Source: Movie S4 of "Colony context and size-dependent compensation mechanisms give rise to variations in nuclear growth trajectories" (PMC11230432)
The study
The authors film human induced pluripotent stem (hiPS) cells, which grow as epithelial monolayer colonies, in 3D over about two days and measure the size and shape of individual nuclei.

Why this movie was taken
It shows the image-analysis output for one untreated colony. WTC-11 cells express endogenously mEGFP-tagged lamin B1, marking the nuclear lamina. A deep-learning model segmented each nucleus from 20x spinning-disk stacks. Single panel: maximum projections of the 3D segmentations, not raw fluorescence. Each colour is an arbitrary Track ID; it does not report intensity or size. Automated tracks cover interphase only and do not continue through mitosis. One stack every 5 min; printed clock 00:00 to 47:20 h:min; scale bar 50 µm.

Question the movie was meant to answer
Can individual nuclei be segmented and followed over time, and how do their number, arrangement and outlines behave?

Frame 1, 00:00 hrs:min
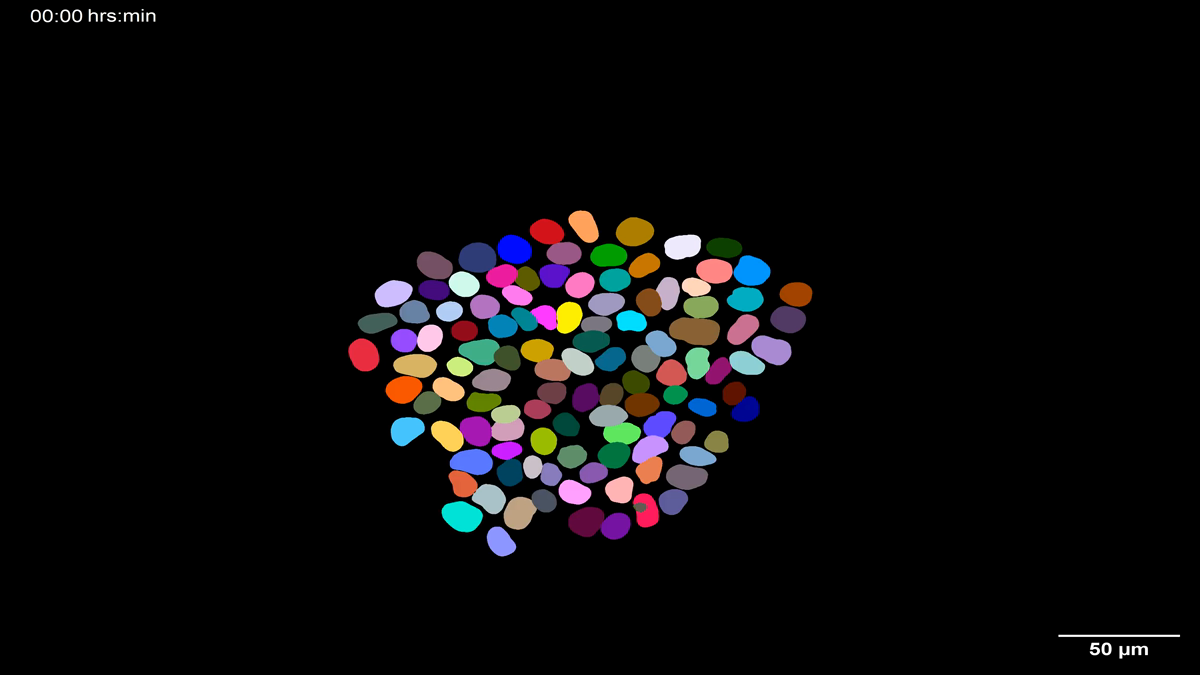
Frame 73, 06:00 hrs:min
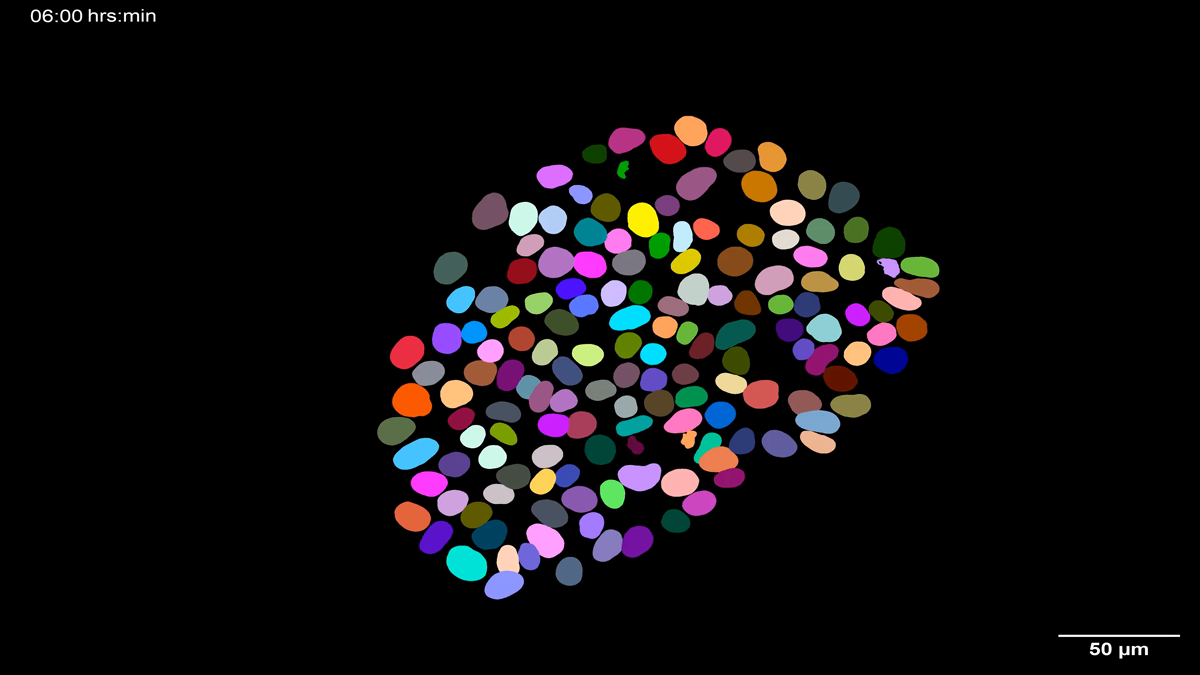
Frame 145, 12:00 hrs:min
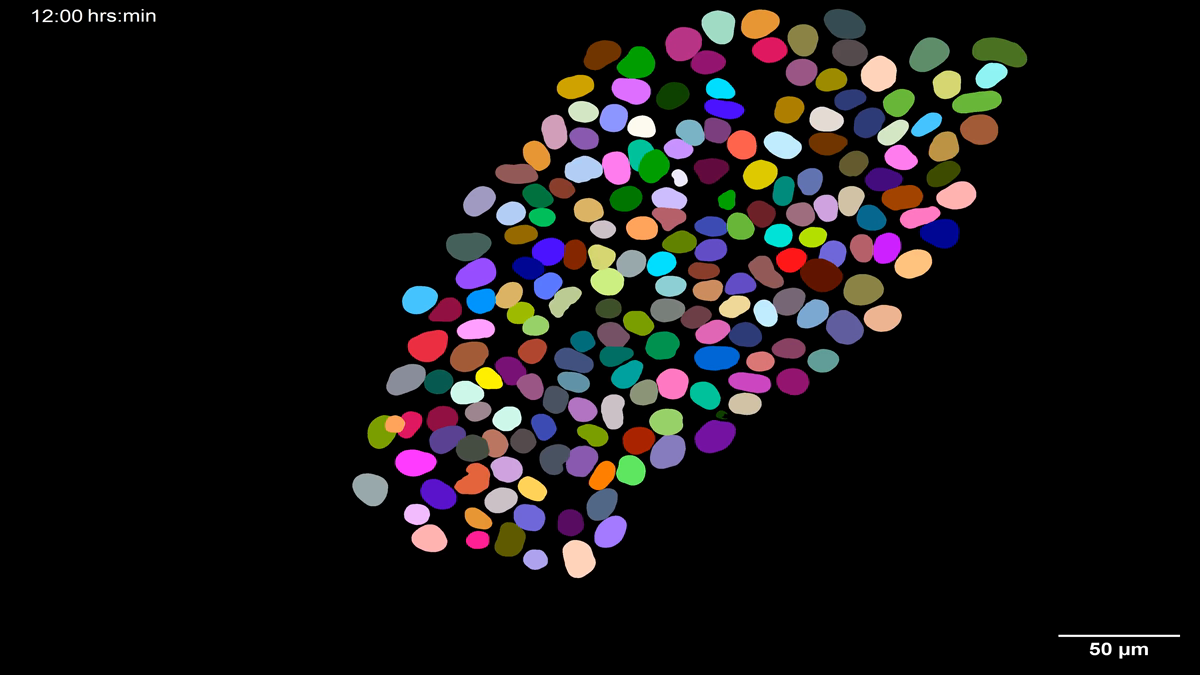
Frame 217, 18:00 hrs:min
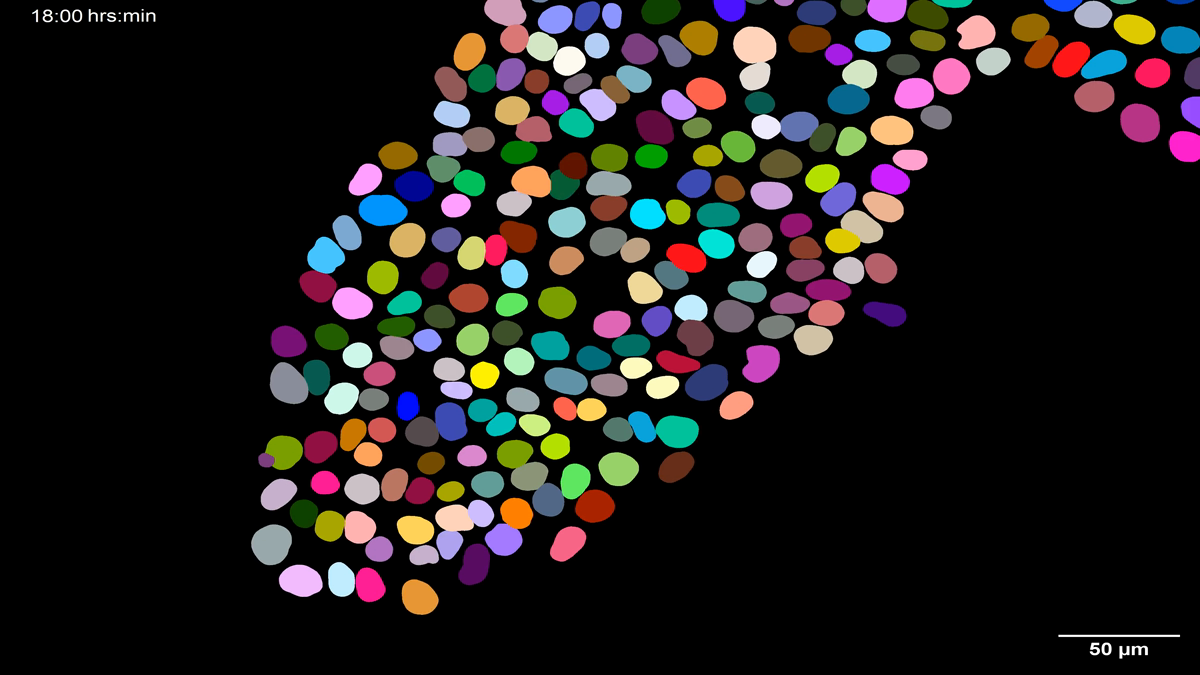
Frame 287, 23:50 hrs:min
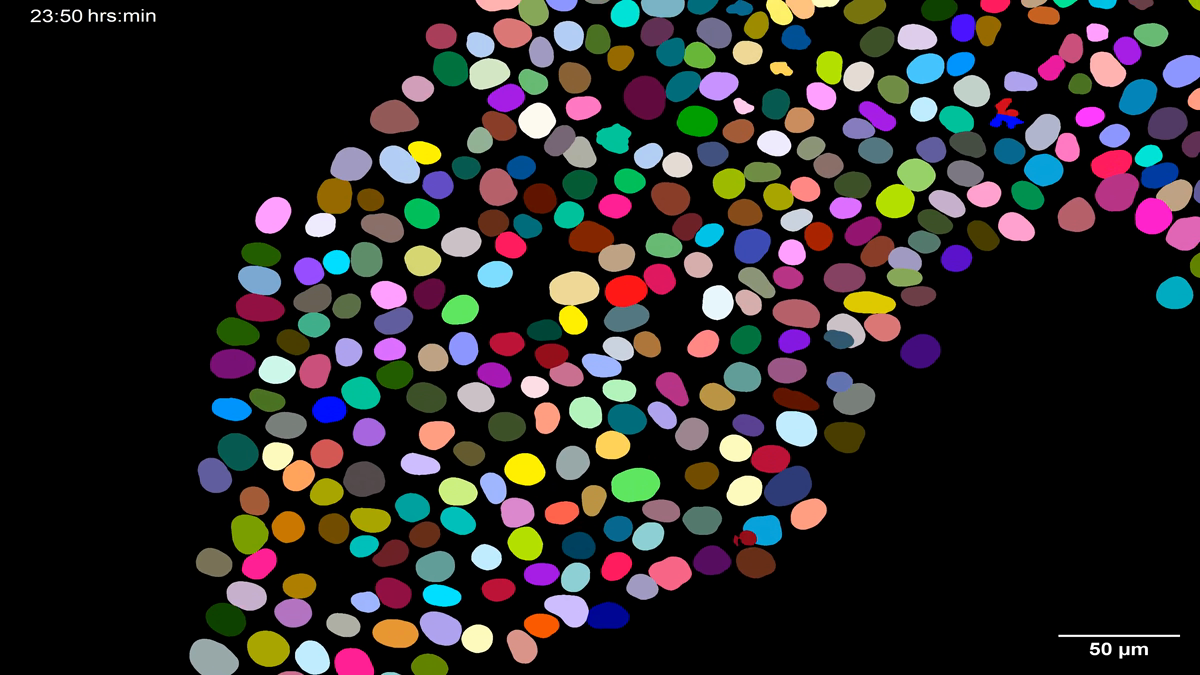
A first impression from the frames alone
The colony extends toward a second group hours before that group is visible. Seen: from the first hours to 12:00 the island lengthens mainly toward one corner while its opposite end stays put. By 13:30–14:00 another group enters from that same corner, moving the opposite way. Established: pluripotent and other epithelial cells can sense neighbours through secreted factors or substrate deformation over limited distances. Inference: the two groups may have been attracting each other before contact, which would explain the one-sided advance that the notes credit only to rim crawling. One colony cannot exclude coincidence.

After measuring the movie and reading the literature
One-sided colony growth toward a neighbour: likely coincidence
One stem cell colony did lengthen toward the corner where a second group later appeared, but the one other colony that could be compared extended the same way with no neighbour seen entering there, so attraction across the gap is untested and coincidence is the simpler reading.

The decisive test cannot be run on these files. It needs the bearing of the nearest neighbour for many colonies, or the uncropped field before the second group arrives. What follows concerns one encounter, plus one colony for comparison.

The core description holds. The edge facing up and right moved from 89 to 221 µm between 0 and 13 h, while the opposite edge measured 64 µm at the start and 67 µm at 10 h. Stage drift was only about 1.5 µm. The newcomer's rim appears at 12.8 h, on a bearing within about 10° of the colony's long axis.

Two details need correction. For four hours the colony spread mostly due right and its far end also grew; the up-right push came mainly at 4-8 h. After 10 h the supposedly fixed end advanced about 80 µm the other way, away from the newcomer.

Does this show attraction? The comparison colony is the main reason for doubt. In 1 of 1 testable cases it made the same up-right extension, 100 to 184 µm in 8 h, yet no group entered at that corner, still open at 20 h. It also widened to the left, and may have had an unseen neighbour. Hourly velocities of the two colonies are not correlated, so shared drift or flow is not supported. The large colony fills the frame and cannot be tested.

Some evidence favours attraction. Between 10 and 12.5 h, nuclei at the front moved toward the future entry point in 33 of 35 half-hour steps, fastest just before the newcomer's rim came into view. Their advance then mostly stopped, but protrusions of the two rims seem to be approaching each other at the top edge by then, so contact alone could explain it. The stop therefore counts neither way.

My preferred reading is ordinary, intermittently polarised spreading that met another expanding group. Persistent colony migration is already published for mTeSR1/Matrigel (PMC11595361). Movement toward neighbours is known for single pluripotent cells: cells 50-200 µm away supplement colonies and those beyond 300 µm do not (PMC4585647). The early gap here, projected backward, was 260-320 µm (inference). Rigid cover glass makes mechanical sensing improbable. No cause was tested.

The paper does not appear to plot elongation or neighbour bearing in the figures viewed. It does say that colonies were kept if centred and with under 10% outside cells. Its figures label this colony 'Small', implying swapped movie captions. Only a colony-to-colony version of neighbour sensing would be new, and one encounter cannot establish it.

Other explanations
1. Attraction before contact by a secreted factor (about 12%). For: alignment; 33 of 35 front-nucleus steps at 10-12.5 h toward the entry point, with the fastest just before arrival; single hESCs at low density move toward nearest neighbours (PMC4585647). Against: projecting the neighbour back at about 10 µm/h gives a gap of 260-320 µm in the first hours (inference), longer than the 50-200 µm or 150 µm reported for single cells; the far end grows away from the neighbour; the other colony did it without one seen. No secreted factor was tested.
2. Mechanical sensing (about 1%). Against: Matrigel-coated cover glass is rigid (established knowledge). Untested by traction measurement.
3. Shared plate-wide cue (about 6%). For: both testable colonies moved up-right at 4-6 h. Against: hourly velocities do not correlate (r 0.23 in x, -0.24 in y; circular-shift rank 11 of 20); drift 1.5 µm. Main versus Large gave r 0.44 in y, rank 4 of 20, not significant.
4. Selection and framing (contributor, not exclusive): authors kept colonies that stayed centred with under 10% outside cells, and a group can only be noticed where it enters the frame.

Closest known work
Nearest: PMC4585647 (opened). hPSCs seeded at low density move with a bias toward the nearest neighbour (Rayleigh and V tests); cells at 50-200 µm supplement colonies, those beyond 300 µm do not. Same: neighbour-directed movement. Differs: single cells, many of them.
PMC11595361 (opened): hPSC colonies migrate superdiffusively in mTeSR1/Matrigel, tracked until merging. Same: persistent colony movement before merging. Differs: no neighbour-bearing test in the passages read.
PMC5428844 (opened): single hESCs random-walk when over 150 µm apart; nearer cells interact.
PMC8077938 (search opening only): model of interaction through soft-substrate deformation.
Li et al. 2010, PMC2877320: could not be opened.
Left as new: only a colony-to-colony version at 200-300 µm, which this movie does not establish.

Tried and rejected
Withdrawn: my first draft called the front's stop in view the most telling evidence against attraction. The check in a check shows that the stop coincides with near-contact of protrusions at the top edge and that front nuclei moved toward the neighbour just beforehand. My first draft also gave 105 µm for the 210° edge at 5 h; that was the 240° ray, and the 210° maximum before 10 h is 93 µm.
Stage drift rejected. Shared cue not supported.
Cells also enter at the lower left from about 24.8 h, so the far end's later growth also points roughly at later arrivals: this can be read as attraction on both sides or as any frame filling up.
Cannot be run here: bearing statistics over many colonies, the gap before 12.8 h, flow or stiffness changes. Limits: top rim leaves view at 12-13 h; the comparison colony may have had an unseen neighbour; mask edges jitter by 10-20 µm from hour to hour.

